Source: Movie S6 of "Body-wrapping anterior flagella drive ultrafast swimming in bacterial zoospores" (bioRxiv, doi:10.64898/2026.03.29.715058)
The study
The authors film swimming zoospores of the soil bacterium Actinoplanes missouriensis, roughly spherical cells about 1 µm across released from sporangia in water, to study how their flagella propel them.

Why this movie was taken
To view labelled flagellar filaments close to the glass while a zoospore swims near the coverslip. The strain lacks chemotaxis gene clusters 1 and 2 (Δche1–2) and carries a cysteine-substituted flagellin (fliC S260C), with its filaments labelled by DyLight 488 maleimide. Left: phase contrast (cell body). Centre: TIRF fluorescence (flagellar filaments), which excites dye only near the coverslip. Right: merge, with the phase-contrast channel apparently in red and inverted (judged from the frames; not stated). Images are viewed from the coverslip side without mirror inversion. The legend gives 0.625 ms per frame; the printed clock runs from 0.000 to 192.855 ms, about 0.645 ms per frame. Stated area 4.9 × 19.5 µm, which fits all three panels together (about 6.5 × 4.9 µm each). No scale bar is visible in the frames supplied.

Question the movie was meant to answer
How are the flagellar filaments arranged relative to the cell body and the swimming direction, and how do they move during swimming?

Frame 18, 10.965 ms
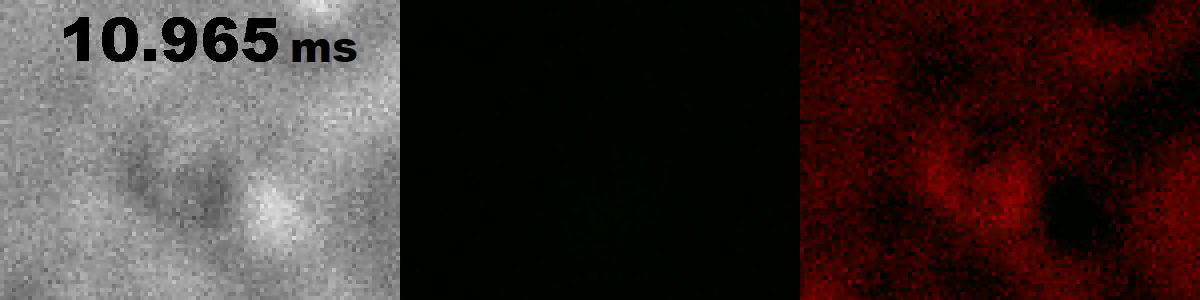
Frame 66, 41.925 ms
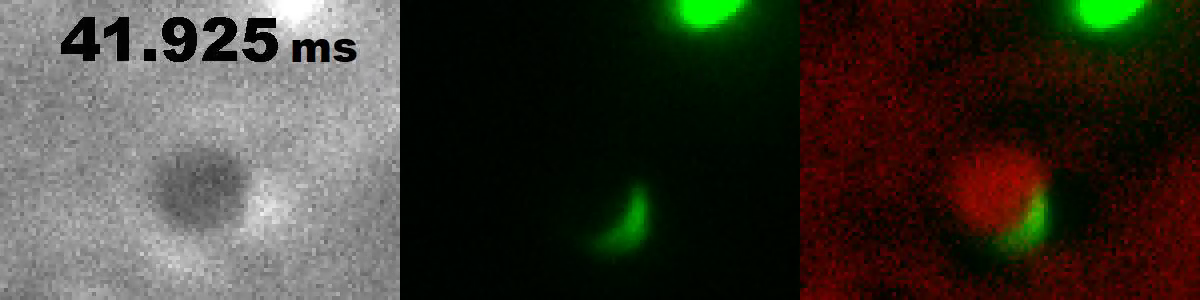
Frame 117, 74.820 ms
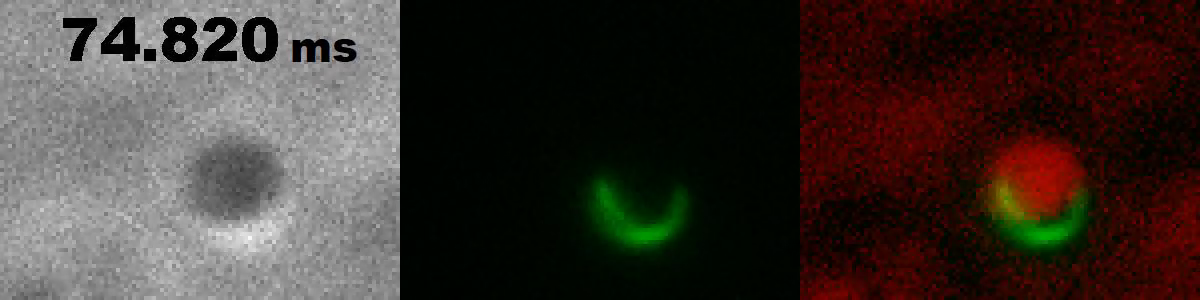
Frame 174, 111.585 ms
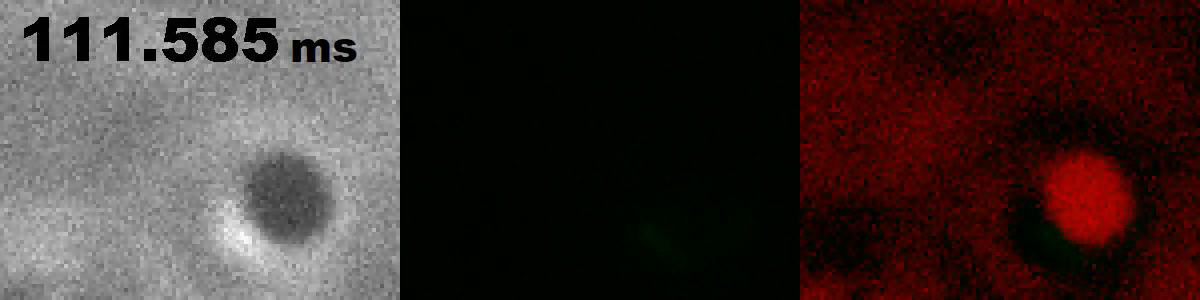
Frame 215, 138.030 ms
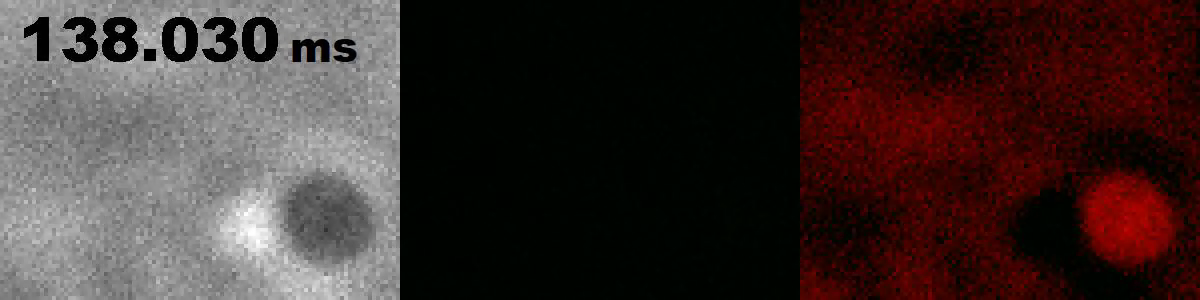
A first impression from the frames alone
The cell advances mainly while the bundle sweeps past the glass, and stalls or slips back while the bundle is dark. In the sampled frames the body jumps forward by roughly 0.2-0.5 µm as the FliC band crosses the coverslip-facing side and exits at the lower, rearward edge (frames 112-117, 129-137, 146-154, 163-171, 180-188). Between these passes it makes little progress or slips back (117-129, 137-146, 154-163, 171-180). Part of this is expected from a circular wobble added to a steady drift. Inference: a bundle sweeping rearward in the narrow gap next to the glass meets more resistance than on its forward return over the far side, so the wall could rectify the circling into net travel, like a paddle or tread. This competes with the pure right-handed screw reading in the notes: both predict forward motion, but the wall mechanism needs the glass. The cell gains only about 0.26 µm per turn (about 23 µm/s at 88 turns per second).

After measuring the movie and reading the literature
Zoospore lurches each turn; wall drive unproven
One swimming bacterial zoospore near glass lurches forward and slips back once per flagellar turn, which is mostly what its circling body would look like from the side, and nothing measured here shows that pushing against the glass drives its forward travel.

Untested first: why the cell lurches. This is one cell, with no measured height, no bulk control and no wall model, and my best quantitative test of tilt failed when repeated on independent windows.

The lurch itself is real. In 7 of 7 turns (frames 79-204) the body moved forward as its filament bundle passed the glass; in 6 of 7 it slipped back in the dark phase. The sums are +2.36 and -0.62 um. Filament signal intrudes on the body image and inflates a plain centroid, but a masked fit holds a synthetic non-wobbling cell to 0.004 um.

The first reader suggested that the wall turns circling into forward travel. I do not find support for that. A circle of constant radius with a slowly tilting axis, added to a smooth drift, gives a bright-half gain of 2.88 um against 2.92 observed. Adding a term for velocity that follows TIRF brightness improves the fit, but its sign is rearward, and it is partly confounded with turn phase. Over 11 non-overlapping windows, advance per turn is unrelated to TIRF peak (rho 0.29, p 0.39). Three further surges occur with little or no TIRF signal, and an edge test shows that they exceed tracking error. Two Movie S4 cells gain about 0.7 um per turn, at unknown heights.

What is seen is a body orbit of 0.22-0.25 um radius whose sense is one way in 7 of 7 early windows and the other way in 4 of 4 late ones. The inference is an axis that tips from nose-to-glass to nose-away.

Several measurements go against this reading. Advance followed the cosine of tilt in overlapping windows (rho 0.71), but not in independent ones (0.36, p 0.27; 0.50, p 0.25). Frames 21-44, dim in TIRF, advance only 0.06 um per turn, less than tilt alone predicts and in line with a wall effect. The circle model leaves 42% of detrended x variance unexplained, and one window breaks the tilt trend. I therefore lower my confidence in projection to about 70% and leave wall drive at about 15%.

A sideways wall push is possible: drift lies about 28 degrees off axis, with 12-13 um/s lateral in two overlapping windows. Its link to TIRF is not significant (p 0.06 and 0.29).

The paper mentions slightly helical tracks from counter-rotation; the figures viewed do not plot the surge. Sideways roll and small speed oscillation near walls are known in models (PMC6356978), and helical tracks in near-spherical cocci (PMC7010408). Left as new is this one measured orbit.

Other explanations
1) Wall turns circling into forward travel (the reader's). For: 7 of 7 bright gains; stroke sharper than a sinusoid; little travel early when TIRF is low; a TIRF term improves the fit. Against: that term has the wrong sign for forward drive; no relation to TIRF over independent windows; 3 surges with little or no TIRF; circle plus drift gives the bright/dark split. The tests are weak (one cell), so not excluded: about 15% as main source of net travel.
2) Wall traction adds sideways drift. For: off-axis drift of about 28 deg and 12-13 um/s lateral in 2 overlapping windows (frames 156-236), opposite to the glass-side sweep; -3 then -13 um/s in the last two. The synthetic edge test gives drift errors of only -1.7 and 0.2 um/s, so cropping does not explain the reversal. Against: lateral advance against TIRF is not significant without overlap (n=11 rho 0.58 p 0.06; n=7 rho 0.46 p 0.29), and one low-height early window is -0.26; axis direction is poor when the orbit is round. About 35%.
3) Bleed-through artefact: real but minor (about 15% of bright gain, 40% of dark slip). Under 3% as the whole effect.
4) Flow or stage drift: nearby particle moved about 0.9 um leftward, against the cell; cannot give 86 Hz. Under 5%.
5) Passing second cell, frames 60-98: affects early windows and TIRF sums; surges go on after it leaves. Under 3%.

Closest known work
Nearest opened: PMC6356978, simulation: body and flagella roll sideways in opposite directions near a wall, speed oscillates slightly as flagella rotate, and some model swimmers approach and escape. Same kinds of motion; differs in being a model with rear flagella.
PMC7010408 (opened): near-spherical magnetotactic cocci on helical paths in 3D (diameter 1.7 um, period 46 ms). Differs: bulk, wider and slower helix, two bundles.
LEFT AS NEW: a measured within-turn body orbit, with its change of sense, in one front-wrapped zoospore near glass.
Abstracts only: PMC3909247 (helical P. aeruginosa), PMC5711944 (P. putida wrapping), PMC12820085 (wrapped screw in narrow passages).

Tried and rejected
Unmasked fit: biased. A check early track (frames 11-78) locked onto the neighbouring particle; its early values (including 0.897 um per turn) are discarded and redone with bounds, checked by eye. A check early track not used for numbers. The tilt-advance correlation of a check is withdrawn as evidence after the non-overlapping test; several a check frequencies also hit the 75 Hz lower bound. S4 filament centroid is not a body position; used only for net speed and turn rate. S3 and S5 cannot test the finding. A check failed on an import.

